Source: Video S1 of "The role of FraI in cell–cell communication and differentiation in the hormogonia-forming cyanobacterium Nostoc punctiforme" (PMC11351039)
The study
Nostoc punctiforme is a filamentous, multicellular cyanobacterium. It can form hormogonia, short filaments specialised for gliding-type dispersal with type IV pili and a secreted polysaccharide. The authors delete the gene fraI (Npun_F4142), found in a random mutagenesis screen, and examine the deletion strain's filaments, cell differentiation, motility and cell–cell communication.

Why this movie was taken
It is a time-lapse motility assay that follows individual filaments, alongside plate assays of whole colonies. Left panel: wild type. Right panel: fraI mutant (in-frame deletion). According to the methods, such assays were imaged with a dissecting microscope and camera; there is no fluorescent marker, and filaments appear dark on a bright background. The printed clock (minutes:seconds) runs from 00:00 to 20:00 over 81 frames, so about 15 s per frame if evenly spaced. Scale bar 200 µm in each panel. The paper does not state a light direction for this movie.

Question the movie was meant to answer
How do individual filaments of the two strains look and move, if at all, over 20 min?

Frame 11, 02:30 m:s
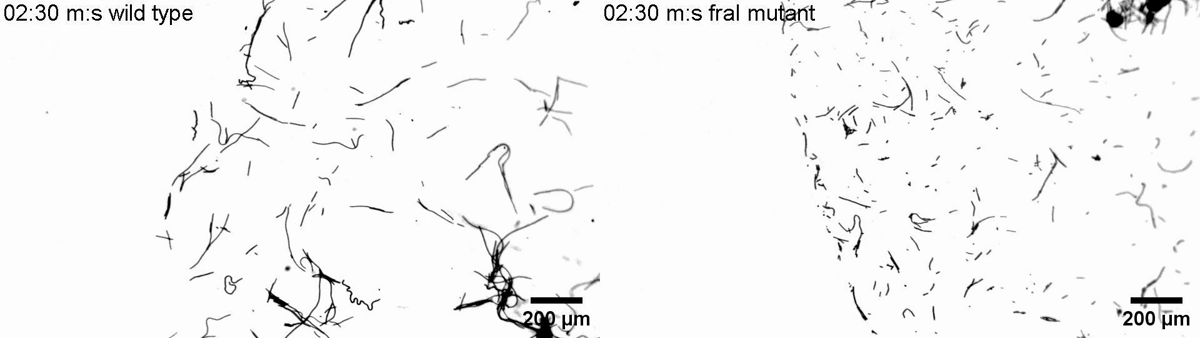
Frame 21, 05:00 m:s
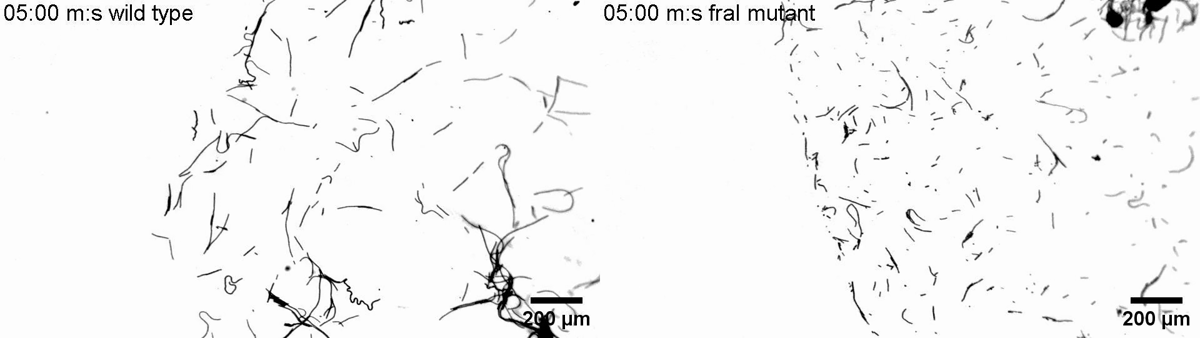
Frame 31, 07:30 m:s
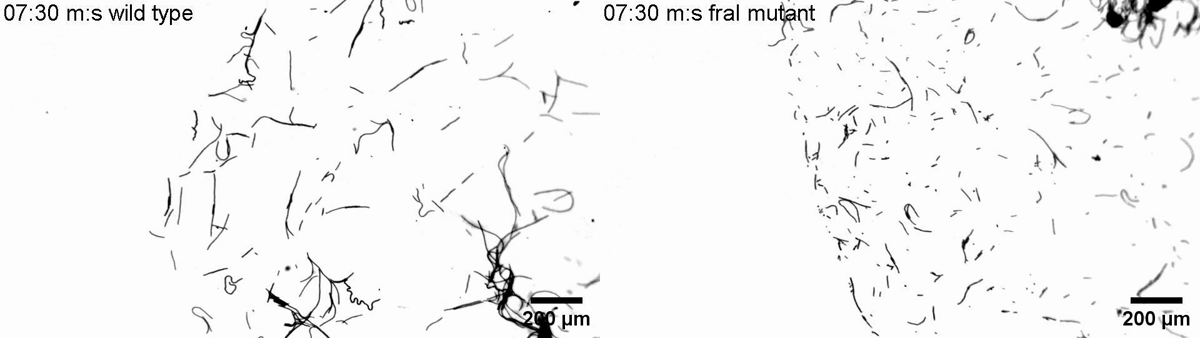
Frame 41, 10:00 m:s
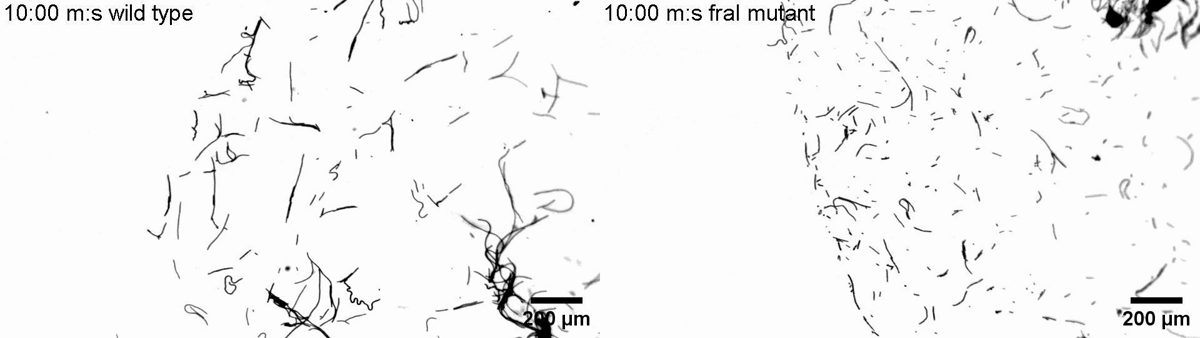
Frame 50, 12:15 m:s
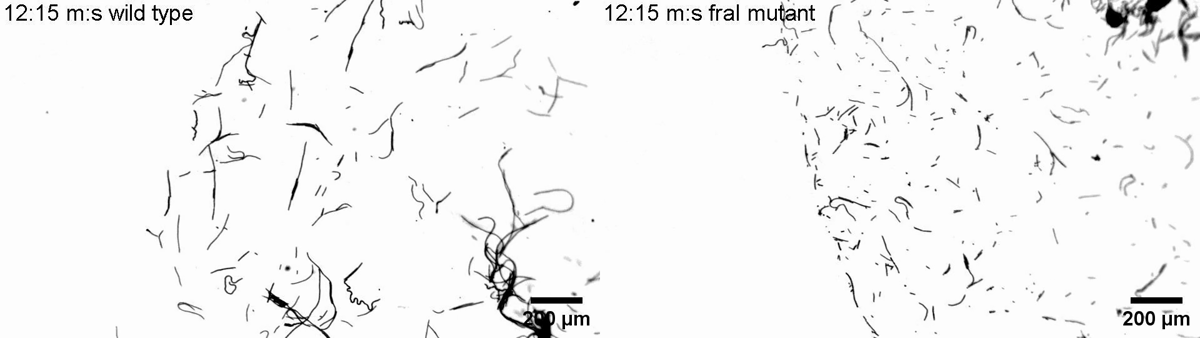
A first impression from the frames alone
A long mutant chain glides out, pauses, then returns along its own track to the piece it left behind. Seen: from about 02:15 to 06:45 the upper tip of this chain runs out roughly 130 µm (about 0.4-0.5 µm/s) while its lower end draws in. Both ends hold nearly still until about 09:00. The upper tip then withdraws steadily while the lower end re-extends along its first line, and by 19:15-19:45 it reaches the small bent piece left at its original end. The return is slower, about 0.2 µm/s by eye. The notes recorded only the final contact. Established: gliding along the chain axis needs many cells to pull the same way, so a reversal needs most of them to switch polarity. Inference: a FraI-deficient chain can still reverse as a unit, so coordination along the chain is not abolished. The slow return may mean that only some cells switched.

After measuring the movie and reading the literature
Mutant filament glides out, stops, and backs up
One unusually long filament of a cyanobacterium mutant with poor cell-to-cell exchange glides out, rests for one to two minutes, then backs up along nearly the same track as a single unit, at under half its outward speed.

What cannot be tested comes first: no single cell or polarity marker is visible, lighting is unrecorded, and no wild-type filament reversed, so the movie says nothing about how fraI affects reversal.

What is seen is one event. In the fraI mutant panel one long thin filament glides out, stops and comes back. Along a path fixed on its track both ends draw one band that rises, flattens and falls. Its length stays at 188 ± 3 µm, and light and dark patches along it keep their distance from the tip (r 0.83-0.98 at zero lag). It is no darker than a single filament. Drift is under half a pixel and no frames repeat. So one unit reversed, rather than two chains sliding.

The first reader's account needs changes. The outward run starts at frame 1 and covers about 180 µm. The "piece left behind" is a separate neighbour, already one arm of the fork in frame 1. The return is unfinished at 20:00 and has two legs, 0.11 then 0.20 µm/s, against 0.47 outward.

The crossing filament does not move, and recoil should fade rather than speed up (inference). Of 14 mutant filaments moving before and after the pause, only this one turned, so a field-wide light cue is unlikely. Self-powered reversal is about 90% likely.

The slow return does not show that only some cells switched. The slowest leg coincides with the lower tip at a debris spot (frames 40-48) and speed rises afterwards. Against snagging as the whole answer, the free leg is still under half the outward speed, and general slowing is too small to fill the gap. The outward run itself was exceptional for this strain. The cause stays open.

The count is 1 of 71 moving mutant tracks and 0 of 75 wild-type. The detector recovers artificial reversals in 77% and 81% of tracks. The filament is also unrepresentative, about five times the mutant mean length; stuck fragments or a mixed filament (Fig 2B) remain possible.

The source already states, without data, that ΔfraI changes direction after a light change and concludes septal communication is not needed. Its FRAP shows residual exchange in the mutant, so this event is not reversal without communication. Reversals are known in N. punctiforme and measured in another species. What is left is one measured example of a known behaviour.

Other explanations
1. Two chains sliding in one bundle (about 4%). Against: conserved length, co-moving marks, single-filament darkness. Residual: fragments stuck end to end cannot be excluded at 3.9 µm/px. 188 µm is about five times the mutant mean of 38 µm and beyond the plotted hormogonium outlier near 0.15 mm, and the leading ~38 µm is paler over part of the movie.
2. Pulled back by the crossing filament, or elastic recoil (about 5%). Against: far end stationary, return speeds up then holds.
3. Drift or a replayed clip (<1%). Against: a check.
4. A light change driving a field-wide turn: not supported, 1 of 14 mutant and 0 of 9 wild-type filaments turned. A local cue is not excluded.
5. For the slow return:
 a. Only some cells pulling: untested.
 b. Snagging: favoured for the first leg. Speed falls to about 0.10-0.11 while the lower tip is at the debris (frames 40-48) and rises to 0.19 after frame 52. Against: the lower tip passed the same spot at frames 23-24 outward without obvious arrest, and even the free leg is only 0.2, under half the outward speed.
 c. General slowing: median mutant mover speed falls from about 0.12 to 0.08 µm/s, and wild type also falls. This is too small alone to explain 0.47 to 0.20.
 d. The outward leg is the exception: 0.47 exceeds the fastest tracked mutant peak (0.44); 0.20 matches the 75th percentile of peaks (0.21).
 e. Mixed filament: Fig 2B shows ΔfraI filaments mixing vegetative and hormogonium cells, so non-pulling cells may add drag. Untested.

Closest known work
Nearest: PMC11351039 (source; passages and Figs 1-4 opened). Same strain and same conclusion, with direction change after a light change stated without data. Left as new: one measured path, pause and speed, with no stated light change.

PMC12286601 (eLife 2025; passages opened): Fluctiforma filaments stop and reverse along tracks with slowing and re-acceleration, mostly within seconds but with a long tail of dwell times; lost coordination shows as buckling and plectonemes. Differs: another species, no septal mutant.

PMC12288463 (J Bacteriol 2025 review; passages opened): in N. punctiforme hormogonia HmpF relocalises to the leading pole during movement reversals, so reversal is already known there.

The source cites HmpF relocation along the filament typically within about 30 s after a light change; those primary papers were not opened.

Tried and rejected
Automatic turning-point counting on projected centroids gave 5 mutant and 2 wild-type hits. The three sites I viewed were doubtful or false, so it was replaced by a path-direction test, which recovered the focal event and was then checked with artificial reversals (77% mutant, 81% wild type detected). Lower-end speeds from the fixed path over frames 10-26 (0.36 against 0.47 for the upper tip) disagree with the upper tip because of the debris spot and corner cutting, as does frames 38-53 (0.06 against 0.11); equal end speeds are claimed only for frames 53-76. Traced lengths for frames 1-12 and from 77 on include the touching bent piece and were not used. Traced length also rises to 196-198 µm at frames 40-42, where the tip merges with debris. The lower end starting back before the upper is about 1 px and is not claimed.

